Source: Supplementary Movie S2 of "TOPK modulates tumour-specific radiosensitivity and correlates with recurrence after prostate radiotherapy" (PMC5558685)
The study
The authors deplete the protein kinase TOPK with siRNA in cultured human cells and test how the cells respond to ionising radiation.

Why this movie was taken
It is one of four movies that go with the live-cell imaging of HCT116 human colorectal cancer cells stably expressing H2B-mCherry, a fluorescent histone that labels chromatin. Cells were transfected with non-targeting control siRNA or TOPK siRNA and, 72 h later, given 4 Gy of radiation in the experiment described. The available caption does not say which siRNA this movie shows, or confirm that these particular cells were irradiated. The same field appears twice: left, phase contrast; right, fluorescence shown in grey, taken to be H2B-mCherry. In the experiment, images were taken every 30 min for 48 h; no clock is printed, and the exact span of this file is not stated. Scale bar 50 µm.

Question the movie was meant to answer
What happens to individual cells and their chromatin during the recording, including whether and how they divide?

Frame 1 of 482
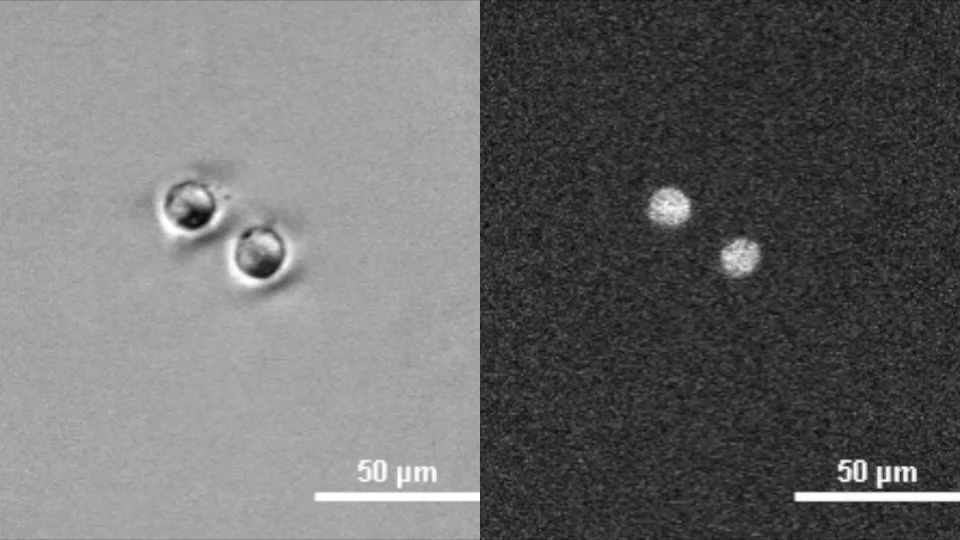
Two HCT116 colorectal cancer cells sit side by side, each with its chromatin labelled by H2B-mCherry, a histone built into nucleosomes, so the signal follows DNA packing and segregation. In a normal cycle these cells copy their DNA, condense it, align it on a spindle, separate the sister chromatids and split by cytokinesis. Ionising radiation breaks DNA. HCT116 cells have working p53 and usually respond by pausing in G1 or G2, and cells that divide with unrepaired damage can missegregate chromosomes. TOPK is a kinase active mainly in mitosis and, in other work, linked to cytokinesis and damage responses. The experiment asks whether losing it changes how irradiated cells arrest, divide or die, though this pair's siRNA and irradiation are unconfirmed.

Both cells now appear to be in interphase. Each nucleus is a smooth disc about 13 µm across, filled with fairly even H2B signal, with no metaphase plate, separating chromatid masses or fragments. The cell bodies are nonetheless rounded, about 15 µm wide and ringed by a phase halo, with little spread cytoplasm. Because the chromatin is not condensed, this rounding probably reflects weak attachment, perhaps after recent plating, rather than mitosis. They could be sisters, but one frame cannot show that.

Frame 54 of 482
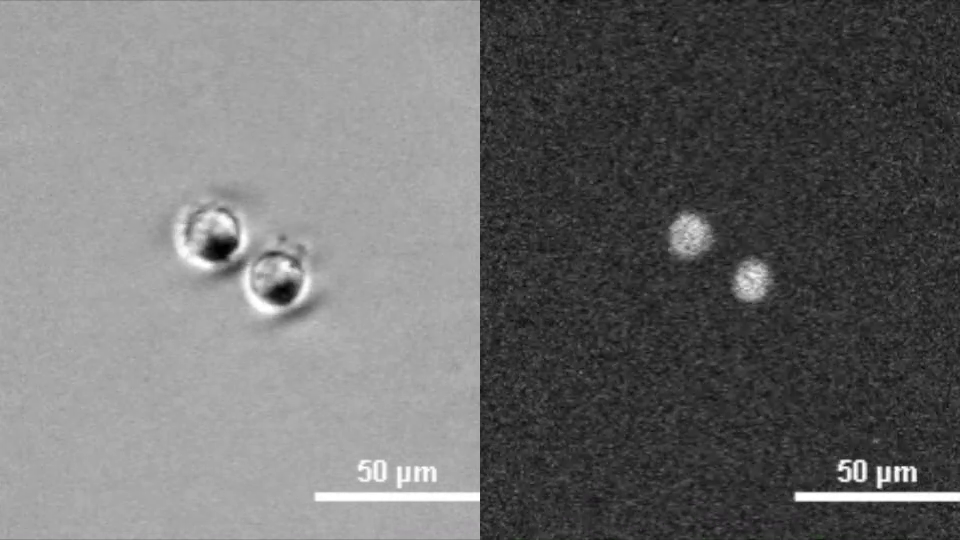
Both cells stay in interphase. Each keeps one nucleus filled with diffuse, fairly even H2B-mCherry signal, and neither condenses its chromosomes, forms a plate or divides. If the 482 frames cover the full 48 h, about 5 h have passed. Mitotic rounding normally comes with condensed chromatin, so rounding that lasts this long without condensation strengthens the case for poor spreading. It also makes very recent plating a less complete explanation, unless these cells are slow to attach.

The nucleus of one cell narrows into an oval and then becomes rounder again without splitting or fragmenting. It is probably being turned or squeezed inside a mobile cell body. The cells shift together by roughly 9 µm, which could include stage drift, but their nuclei also come about 3 µm closer, so the cells themselves move a little. Small bumps at one cell's edge suggest cortical activity. The lack of division fits ordinary G1, S or G2 as well as a damage checkpoint, and this interval cannot separate them.

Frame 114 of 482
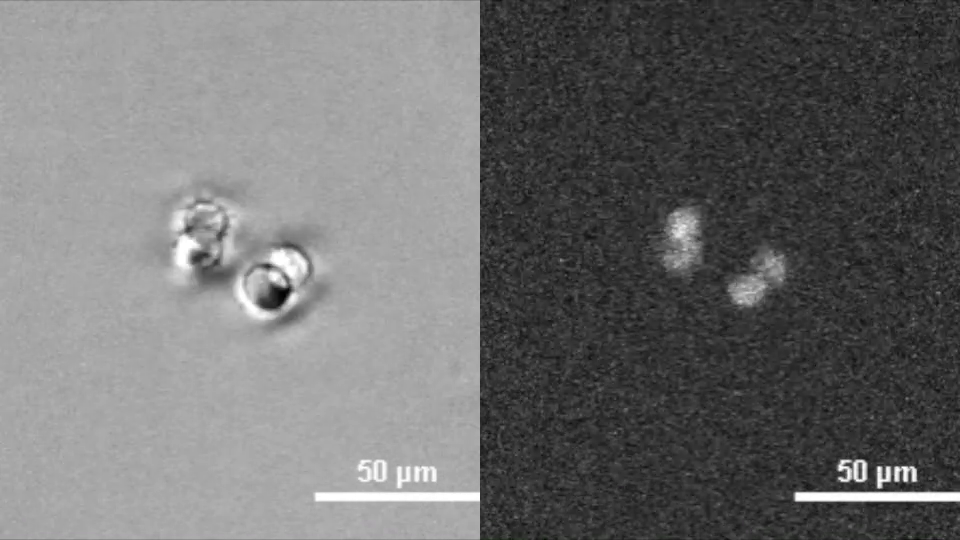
Both cells pass through mitosis, one after the other, so neither was held in a lasting G2 arrest. The first condenses its chromatin into a larger, uneven H2B-mCherry mass with a bright rim (frame 69), gathers it into a compact plate (71-74), and splits it into two masses as its body cleaves (76). The second begins to condense by frame 94, still has a side arm on its plate at 96, probably chromosomes not yet aligned, holds a tight plate to 104, and has separated its chromatids by 106. If the file spans 48 h, the two separations come about 3 h apart. The second mitosis takes longer, about 75 min from condensation to separation against about 45 min, perhaps because the spindle checkpoint waits for late chromosomes, but neither cell stalls for hours. Similar timing would suit sisters, or cells released from a shared checkpoint delay, but proves neither.

At frame 76 faint H2B signal and a small separate spot lie between the first cell's parting masses, so some chromatin probably lagged or formed a bridge. The gap is almost clear by frame 79. The second cell's masses part cleanly. The first pair then repeatedly looks like one body with one bright nucleus, whose total signal is about the sum of the two, so the daughters overlap rather than fuse. Their edges are bumpy, suggesting blebbing, but their nuclei are not fragmented. Incomplete abscission could be missed.

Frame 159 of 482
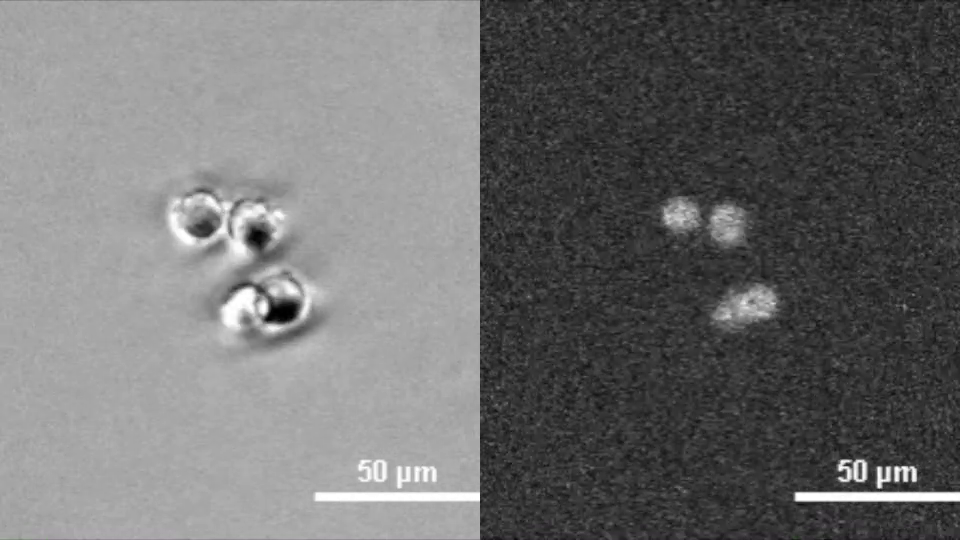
All four daughters stay in interphase after the two divisions, with one diffuse H2B-mCherry nucleus each and no new condensation, fragmentation or death. If the file spans 48 h, this is about 4.5 h, so they are probably in G1; these frames cannot tell normal G1 from a p53-dependent arrest.

Each sister pair stays in contact while its cells roll around each other. In the later-dividing pair, the H2B signals merge into one mass, separate into two, merge again and finally form an elongated shape with a fainter end. Because two cell outlines reappear, one sister is probably climbing over the other, not fusing with it. Cell-cell adhesion would explain the pairing, though a lingering midbody or a chromatin bridge hidden by the overlap remains possible.

The earlier-dividing pair keeps blebbing, so its actomyosin cortex is probably still contracting against a weakly anchored membrane. Intact nuclei argue against late apoptosis. None of the daughters spreads, which again fits poor attachment.

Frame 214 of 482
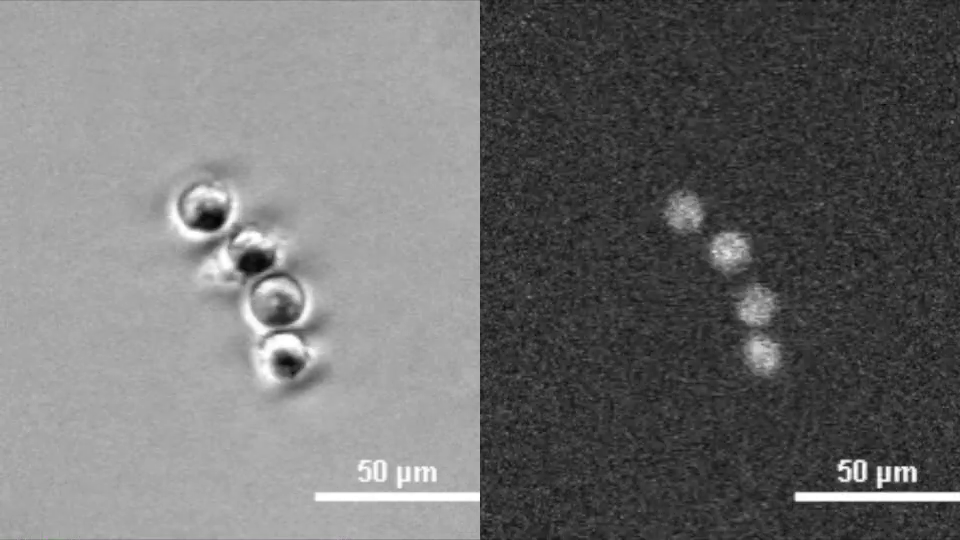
All four daughters remain in interphase, each with one round, diffuse H2B-mCherry nucleus and no sign of mitosis or chromatin fragmentation. If the file spans 48 h, about 10 h have passed since the second division, so they could be in G1 or already in S phase; H2B cannot tell these apart or reveal a p53 arrest.

The later-dividing sisters separate, stack into one outline with a single brighter H2B mass, then come apart as two cells with nuclei about 15 µm apart. The summed signal and clean separation confirm overlap rather than fusion and make a persistent chromatin bridge less likely, though a thin one could be missed.

The two pairs now touch in a chain, probably held by cell-cell adhesion while their grip on the substrate stays weak. Blebbing is uneven: one sister in each pair currently has an irregular edge while the other is smoother. Because blebs change shape while nuclei stay intact, cortical contraction remains likelier than late apoptosis, but early stress is possible.

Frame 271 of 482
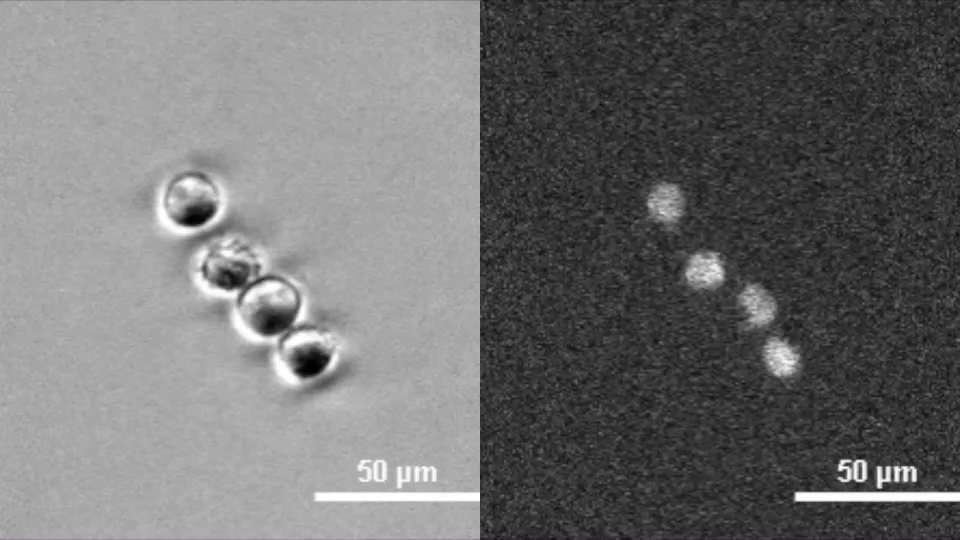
All four daughters stay in interphase, with no second mitosis and no fragmented H2B-mCherry nucleus. If the file spans 48 h, this adds nearly 6 h and puts them roughly 16 h past the second division. That is still compatible with a normal cycle, so it does not establish an arrest.

The sisters now differ lastingly in cortical behaviour. In each pair one cell stays round and smooth while the other keeps changing its bumpy outline, most strongly in the earlier-dividing pair. In the later-dividing pair, the blebbing sister's nucleus alternates between round and a shorter, brighter oval, probably as contraction squeezes or turns it. Because it rounds up again, this is not progressive apoptotic condensation. Apoptotic blebbing elsewhere usually leads to nuclear collapse within a few hours, so sustained actomyosin contraction fits better, though sublethal stress remains possible.

By the end, the earlier-dividing sisters have moved apart, leaving a gap with no visible chromatin bridge. Their blebbing member stays against the other pair, so sister contact was probably ordinary, breakable adhesion.

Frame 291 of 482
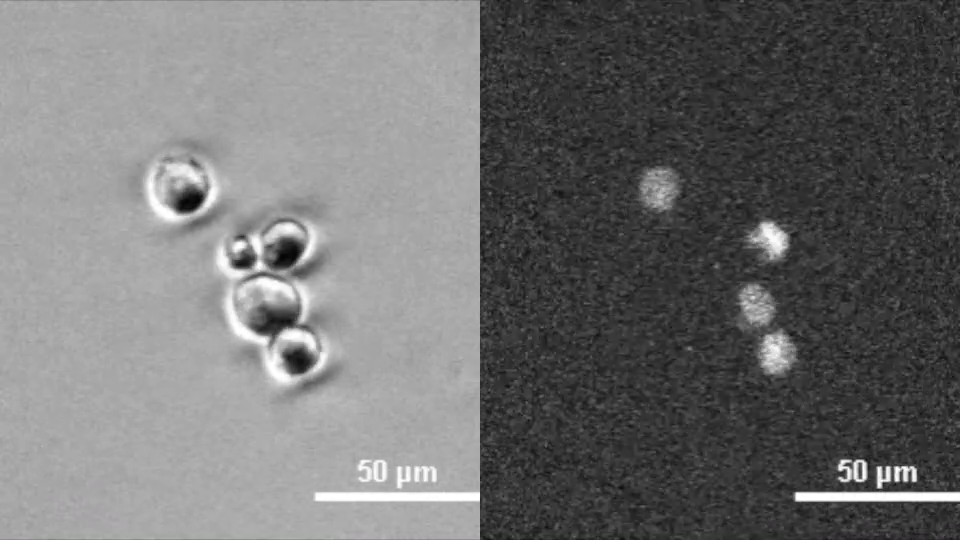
The blebbing daughter of the earlier-dividing pair now leaves its long steady state. Its H2B-mCherry mass becomes smaller, brighter and uneven while blebbing intensifies. By frame 291 its ragged outline has resolved into two smooth bodies, a larger one holding all the visible chromatin and one about 9 µm wide without detectable H2B. This is not a normal division, since no plate or separating chromatid masses appear. The cell has probably pinched cytoplasm into a large bleb or anucleate fragment, although a thin neck may still join them.

Compaction with fragmentation makes early apoptosis more plausible for this cell than my last note allowed. The chromatin has not broken up, however, so strong cortical contraction squeezing the nucleus, or an abnormal mitotic entry with lopsided furrowing, remains possible. If the file spans 48 h, this took about 2 h, with the split within the last half hour.

The other three daughters stay in interphase with diffuse chromatin, so the change is confined to one cell.

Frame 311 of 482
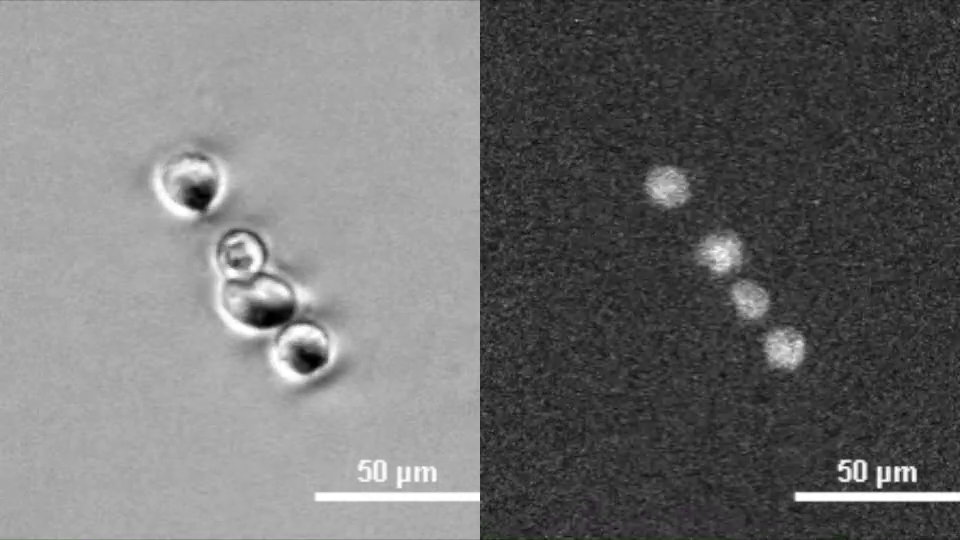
The blebbing daughter has not gone on to fragment or die. Its two-lobed shape lasts until frame 310, with the bright H2B-mCherry mass crowded to the far side of the larger lobe and a faint extension toward the smaller one. By frame 311 it is a single round outline, about 15 µm wide, with broader, rounder and less intense chromatin. The extension suggests that the nucleus was stretched toward a constriction, so my earlier reading of a pinched-off anucleate fragment now looks less likely.

The simplest explanation is that cortical tension relaxed, the smaller lobe was drawn back in and the squeezed nucleus rounded up. The change happens between two neighbouring images, however, and a small ring remains inside the outline, so the lobes may instead be stacked after the cell turned end-on. Apoptotic condensation is rarely reversible, so real re-expansion would weaken the case for apoptosis.

The other daughters stay in interphase, about 20 h after the second division if the file spans 48 h. This is around one usual HCT116 cycle, so arrest is still unproven.

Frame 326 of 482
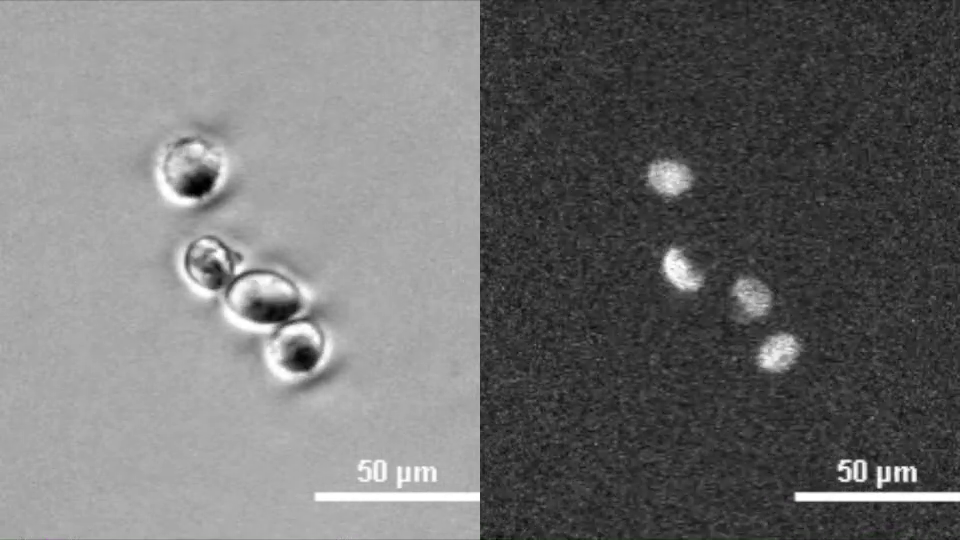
The blebbing daughter's chromatin is not settling back into a normal interphase nucleus. Its H2B-mCherry mass goes from a disc to a bright, cap-like crescent (frame 319), back to a broad disc (321-323), then to a sharp crescent along one side of the cell at frame 326. If the file spans 48 h, this takes about 1.5 h. The cell also shifts and turns, so the simplest reading is one cup-shaped mass seen alternately face-on and edge-on, perhaps pressed aside by a vacuole or cytoplasmic bulge. The round, dimmer view at frame 311 may therefore have been a change of angle, so it is weaker evidence against apoptosis than I suggested.

Crescent-shaped chromatin is common in early apoptosis, and this cell looks granular, with a weaker halo than its neighbours, which fits altered cytoplasm. Without fragmentation, however, reversible squeezing remains possible.

The cell briefly touches its sister, then moves away. The other three stay in interphase.

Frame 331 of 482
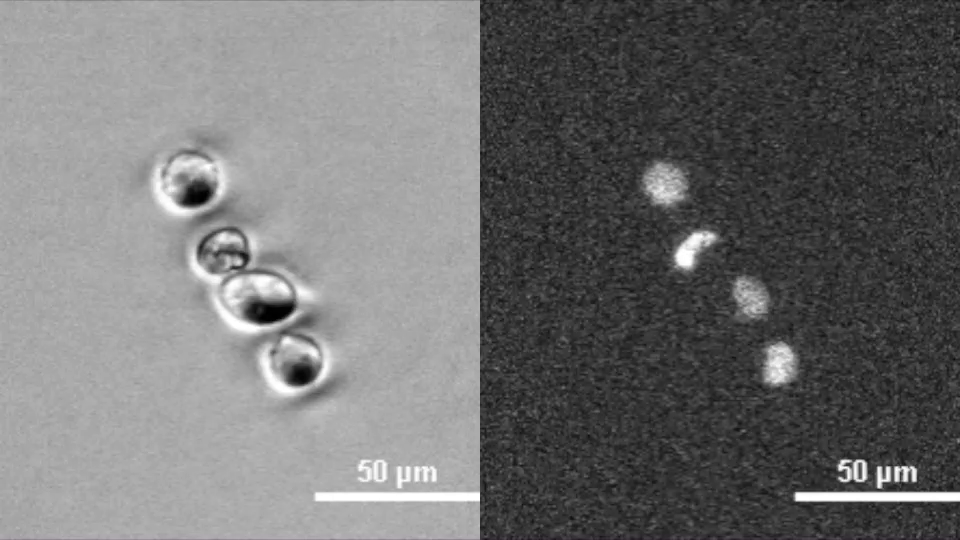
The blebbing daughter keeps its chromatin packed against one side of the cell. The H2B-mCherry crescent narrows and brightens, then turns so that its hollow side faces the elongated neighbour, ending as a bean with one denser end. Rotation toward an edge-on view could sharpen it, but further compaction is likely too. Curved internal boundaries in the cell fit a vacuole or folded cytoplasmic lobe pressing the nucleus aside. Together with the weak halo, this favours early apoptosis over simple squeezing, although the chromatin stays in one piece. The small protrusion beside the neighbour is no longer visible at the end. The other three daughters remain in interphase.

The file repeats each image for two or three frames and holds 193 different images, so it spans 48 h at 15 min per image or 96 h at 30 min. In a companion movie with the same frame structure, a cell born at one division divides again 80 images later. That is an ordinary 20 h cycle on the 48 h scale but an unusually long 40 h on the other, so 48 h is likelier, though not confirmed.

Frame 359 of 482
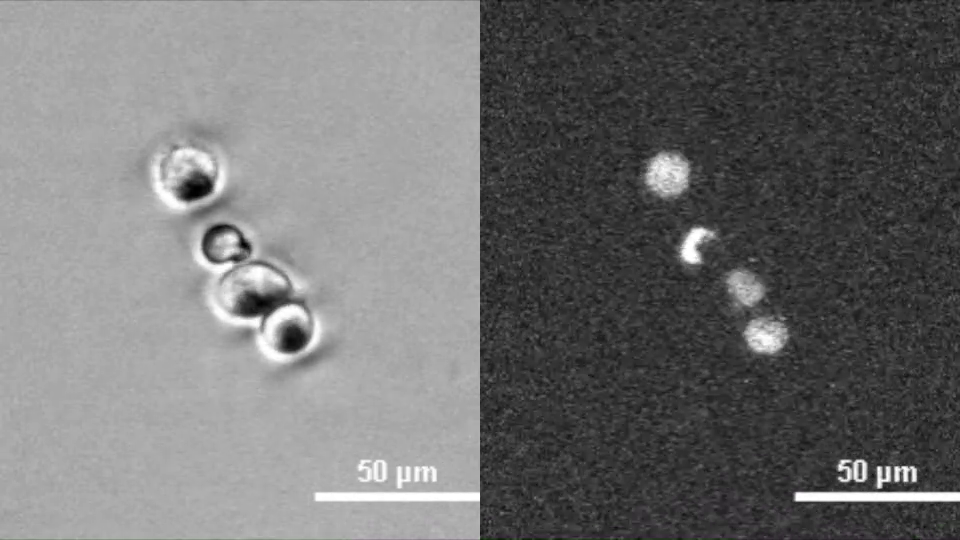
The abnormal daughter stays on a probable path to early apoptosis, but slowly. Its H2B-mCherry mass remains a bright crescent, curving into a tighter C, and no longer returns to a disc. This makes reversible squeezing or a change of viewing angle less likely. The cell body shrinks slightly, its rim darkens on the chromatin side, and a small bump forms facing the elongated neighbour, consistent with condensed cytoplasm and local blebbing. A vacuole or folded lobe could still be bending the nucleus. An engulfed neighbour is unlikely, because all four nuclei remain accounted for. The chromatin is still in one piece, so death is not established.

The later-dividing sisters come back into contact as the elongated one rounds up somewhat, but their chromatin stays diffuse, so this is not mitotic rounding. The fourth daughter, sister of the abnormal one, keeps accumulating H2B: its total signal rises by about a quarter here and is now about twice its level around frame 250, while the elongated cell's stays flat. Passage through S phase would explain this, though H2B also reports how much reporter the cell makes.

On a 48 h span these daughters are about 25 h past the second division. That is longer than a usual cycle, so delay is becoming likely, but arrest is not proved.

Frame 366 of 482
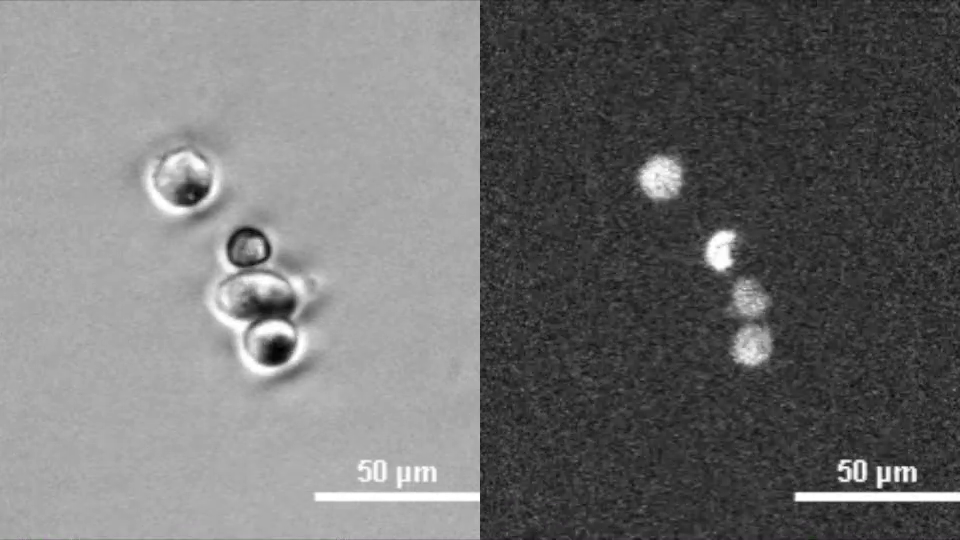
The abnormal daughter keeps its condensed chromatin in one piece while its cytoplasm seems to change further, so a slow death is still the likeliest reading. Its small bump is drawn back in, leaving a rounder body about 13 µm wide with a dark rim, a duller interior and almost no halo. Tight cytoplasmic condensation alone would probably keep the cell refractile, so it may also be losing contents or membrane integrity, although a focus shift could contribute and no permeability dye tests this. Its H2B-mCherry C becomes a thicker half-moon with the hollow partly closed, more likely a cup-shaped mass turning than chromatin decondensing, since it stays bright.

This cell now rests against the elongated neighbour, slightly farther from its own sister, while the later-dividing pair swivels but stays in contact. The elongated cell shows a faint granular tuft at its free edge, perhaps a bleb or attached debris. The three other nuclei remain diffuse and interphase-like, so there is still no second mitosis.

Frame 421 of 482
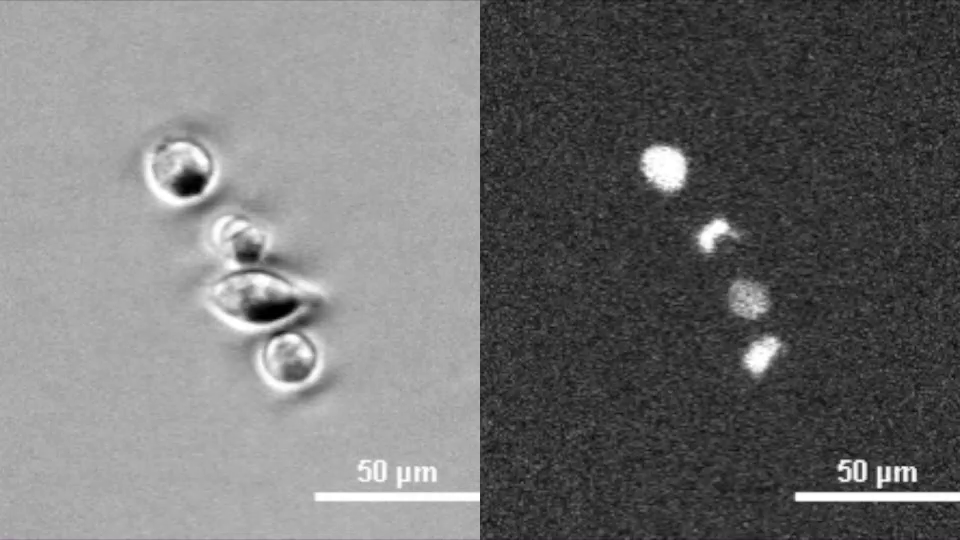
The isolated smooth daughter, sister of the abnormal cell, goes on enlarging its chromatin signal without dividing. Its total H2B-mCherry rises by at least a third and its nucleus widens, while the elongated cell's signal rises only slightly, so a general illumination change is unlikely. Its total is now well above that of its mother just before mitosis, and part of the nucleus is saturated, so the true rise is larger. A G2 delay, another round of replication without mitosis, or reporter build-up could each explain it.

The rounder daughter of the later-dividing pair, which blebbed earlier and is now smooth, changes nuclear shape again. Its H2B mass turns oval and brighter at about frames 381-391, returns to a dimmer disc at 396-411, and is compact, bright and notched at 421. Because the first compaction reversed, a flattened nucleus tilting is the likeliest reading, though condensation for mitosis or death is still possible at the last frame. No plate or chromatid separation shows.

The abnormal daughter's chromatin becomes a smaller, ragged crescent with a thin tail, and its body shows a bright lobe beside a darker one at frame 421. This favours continuing degeneration, although clear fragmentation is absent. The elongated cell draws out a tapered tip where its granular tuft was, making a protrusion likelier than loose debris.

